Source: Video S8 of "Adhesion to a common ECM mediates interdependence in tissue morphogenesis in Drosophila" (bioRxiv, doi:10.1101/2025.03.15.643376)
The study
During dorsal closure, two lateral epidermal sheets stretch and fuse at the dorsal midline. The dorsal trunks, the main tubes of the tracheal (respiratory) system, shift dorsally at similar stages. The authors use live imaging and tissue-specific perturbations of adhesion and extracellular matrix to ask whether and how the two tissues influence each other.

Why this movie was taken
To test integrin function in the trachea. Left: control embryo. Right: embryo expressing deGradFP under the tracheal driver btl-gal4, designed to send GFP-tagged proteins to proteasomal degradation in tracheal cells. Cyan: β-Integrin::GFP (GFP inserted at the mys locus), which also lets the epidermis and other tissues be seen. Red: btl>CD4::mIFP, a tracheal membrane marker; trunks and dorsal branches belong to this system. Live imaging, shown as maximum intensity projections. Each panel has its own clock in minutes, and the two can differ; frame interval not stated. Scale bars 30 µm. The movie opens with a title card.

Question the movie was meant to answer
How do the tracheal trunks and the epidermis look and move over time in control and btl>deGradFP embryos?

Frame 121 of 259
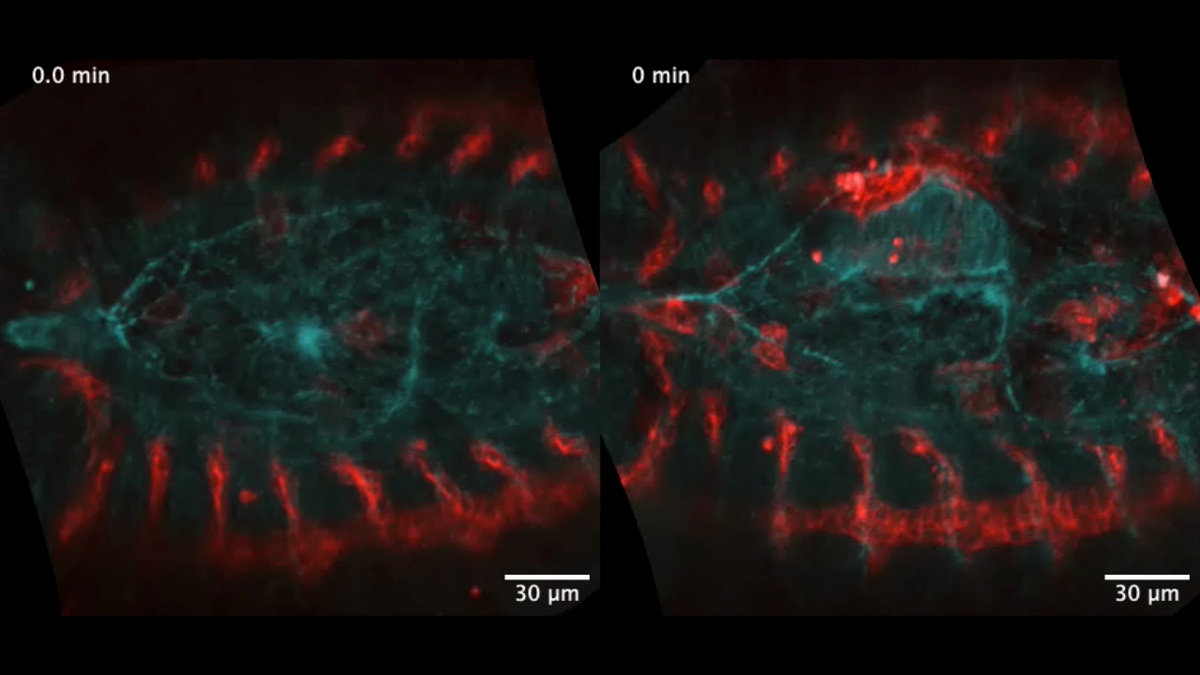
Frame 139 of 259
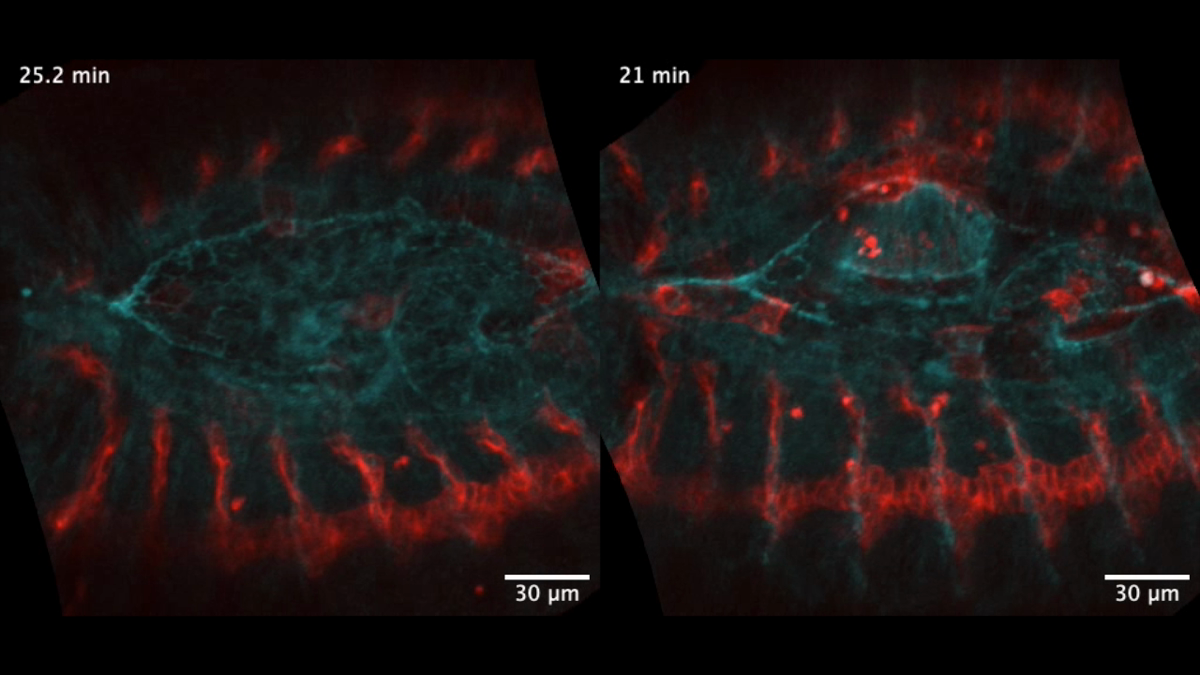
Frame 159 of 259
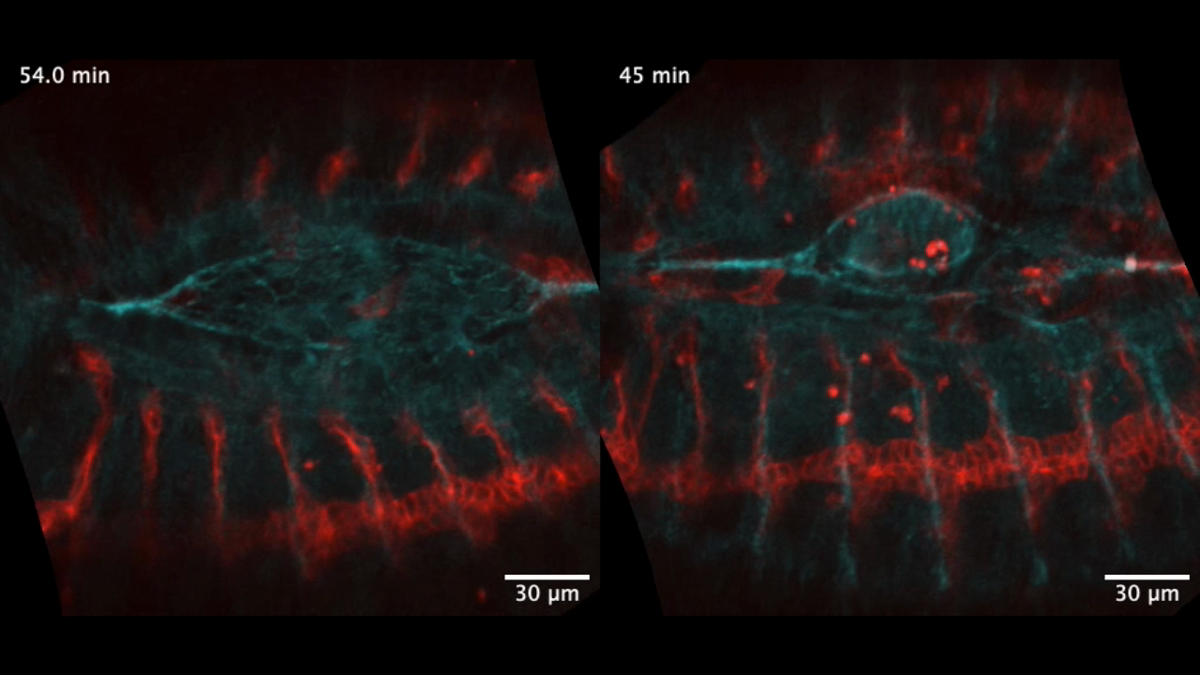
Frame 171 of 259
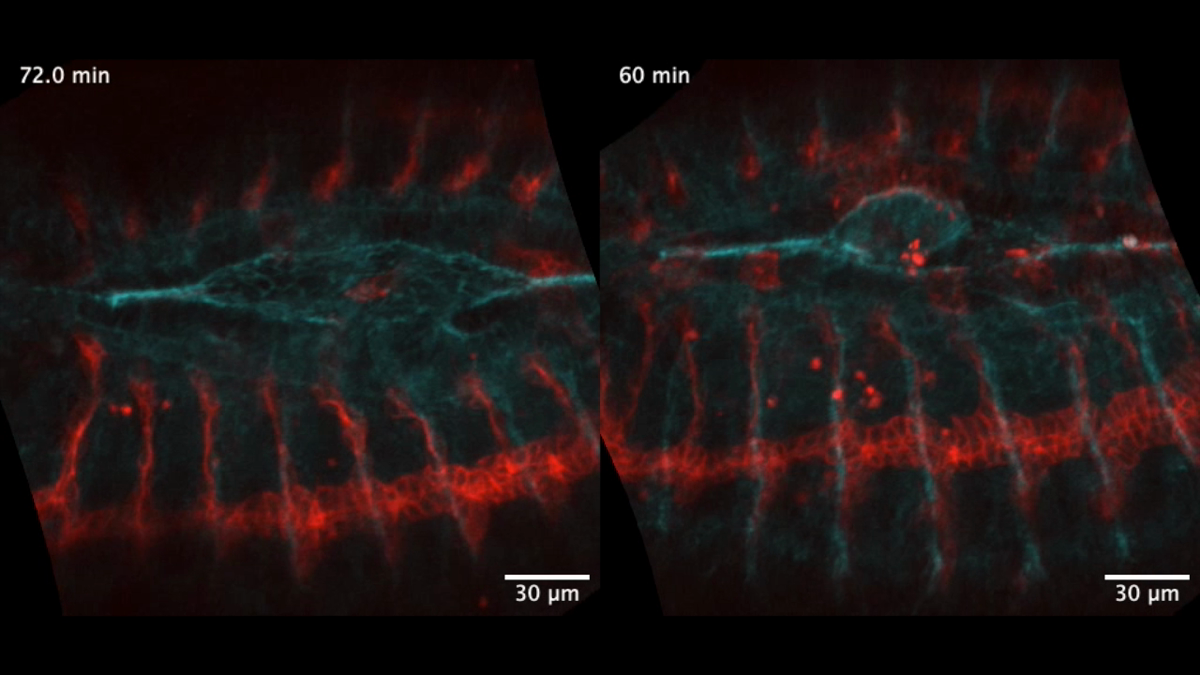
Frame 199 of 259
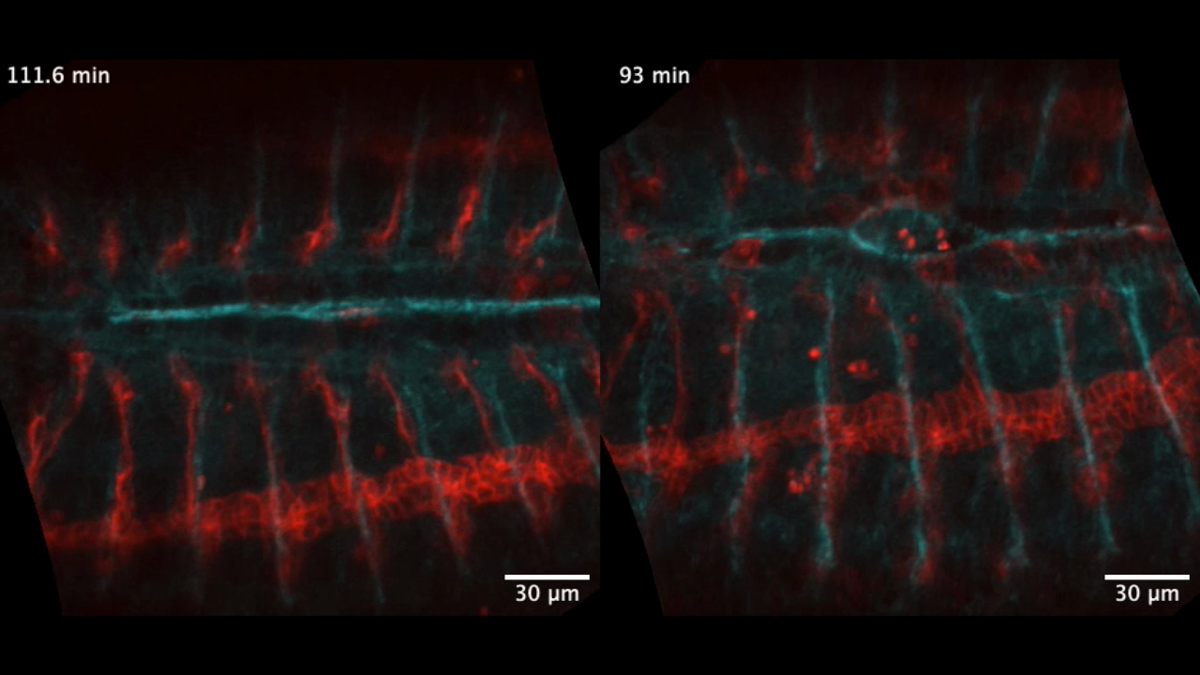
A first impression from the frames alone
Some driver-positive patches stay beside the seam after closure, so they may be epidermal instead of amnioserosa. Seen: a broad patch with a straight bright dorsal border lies near a branch tip from the start, moves dorsally, becomes blocky and remains beside the closed seam to about 147 min. A second patch nearer one canthus also stays outside the seam. In the control, a labelled cell in the opening is instead compressed into the seam. Inference: the deGradFP patches may be leading-edge epidermis or underlying dorsal cells, revising the summary's general attribution to amnioserosa. If epidermal, integrin could be degraded directly in the closing sheet.

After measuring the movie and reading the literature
Tracheal driver also marks cells beside closure seam
The genetic driver used to remove integrin only from fly breathing tubes also labels scattered blocks of cells near the edge of the closing skin, in the control as well as the treated embryo, so the treatment may not be confined to the tubes; what these cells are and whether they lost integrin could not be settled.

What these projections cannot test comes first: there is no depth information, no lineage marker, and no validated measure of integrin inside single cells. Cell identity and any effect on closure are therefore inference.

During dorsal closure, two epidermal sheets meet over the amnioserosa. The movie asks what happens when integrin is removed from the tracheal system with btl-gal4. The first reader noticed red, driver-positive blocks that stay beside the seam.

The blocks are real. I tracked two in the one deGradFP embryo. Both stay outside the seam; one of the two (C) stays a broad block to 165 min. Its dorsal border lies on the leading edge where that can be resolved. Its projected area falls from 323 to about 240 µm² in the first hour, then stays near 190-240. By the same measurement, a labelled cell in the control opening falls from 232 to 74 µm². The second block (B) begins as two lobes on either side of the edge and shrinks to a small ring, which fits internalised amnioserosa at least as well as epidermis.

The implied contrast with the control is wrong. The control panel carries two dimmer blocks of this kind, one on each flank; the upper one straddles the edge and is smaller by frame 185. Of four other movies, Video S1 clearly shows multicellular label outside the branches and Video S2 has one ambiguous patch. Driver activity outside trachea is thus not peculiar to deGradFP in these recordings.

The best explanation is mosaic off-target driver activity. That C is leading-edge epidermis I put at 55-60%, and B at 35%; peripheral amnioserosa tucked under the epidermis is the main rival.

Integrin loss in the blocks was not found. Cyan in C is often above its right flank, B is only slightly low, and the correlation along the seam stands out in one of five frames. Signal from other depths could hide a loss, so I cannot tell.

Fig. 5D-E' displays some of these cells without comment. The passages found in the preprint and published version (PMC13260368) describe depletion as tracheal and read the delayed closure as interdependence; GFP loss was tested across the trunk. mys mutants detach amnioserosa from the leading edge (PMC10803605), so direct loss in such cells is a possible, untested contribution to the delay. Off-target Gal4 activity is a familiar problem. What is left as new is its location here, and the check it calls for.

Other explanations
1. Peripheral amnioserosa cells partly under the epidermis, later internalised. For: B and the control upper patch straddle the edge; B shrinks to a ring; a labelled cell in the opening suggests the driver can be on in amnioserosa. Against for C: no collapse after the first hour and a position outside the seam to 165 min. About 25% for C, 50% for B.
2. Cells beneath the epidermis (cardioblasts or other dorsal mesoderm). For: no depth information. Against: blocks instead of a row of small cells. About 10%.
3. Tracheal tip cells or haemocytes. Against: branch tips are separate and ventral of C until late; haemocyte-like cells are small, round and mobile. For: C overlaps a branch tip in frames 229-259, and late B is small and round. About 5%.
4. Display or codec artefact. Against: same patches in Fig. 5D'-E' and similar ones in Video S1. Under 2%.
5. A deGradFP-induced effect. Against: the control panel has patches too. The brighter, more numerous patches here are one embryo with unknown display scaling, so an effect on their number or level is untested.

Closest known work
PMC13260368 (opened, keyword passages): published version of the source, and the nearest paper. Same experiment and delay; the passages found do not discuss off-target driver cells. Left as new: the presence of such cells by the leading edge, control included, and the caveat it raises.
PMC10803605 (opened, passages): mys mutants detach amnioserosa from the leading edge. Same: integrin is needed at this boundary. Differs: whole-embryo mutant, no btl driver.
PMC8803062 (opened, passages): direct btl reporter; discusses a drawback of btl-GAL4 (UAS transgenes also active in trachea); no epidermal expression in the passages found.
PMC12071433 and PMC11053112 (not opened, search results only): ectopic activity of other Gal4 drivers (AB1, esg).
PMC9148979 (not opened): first-row epidermal cells elongate under amnioserosa pull.
No paper describing btl-gal4 in leading-edge epidermis was found in a limited search.

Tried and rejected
Integrin depletion in patches: flank comparison and strip correlation inconsistent, and not validated on the trunk, so 'cannot tell', not 'absent'. The dark cyan area in the upper-flank patch (frames 121-134) was not used: other regions are equally dark and folding is possible. Otsu areas for C in a check fragment at some frames (73-265 µm²); a check areas, with a lower threshold and filled holes, were used for C. B's areas come only from a check. The automatic leading-edge row in a check jumps for C at some frames, so edge coincidence rests on inspection. The claim that the control lacks such patches was rejected. Two scripts failed and were rerun.

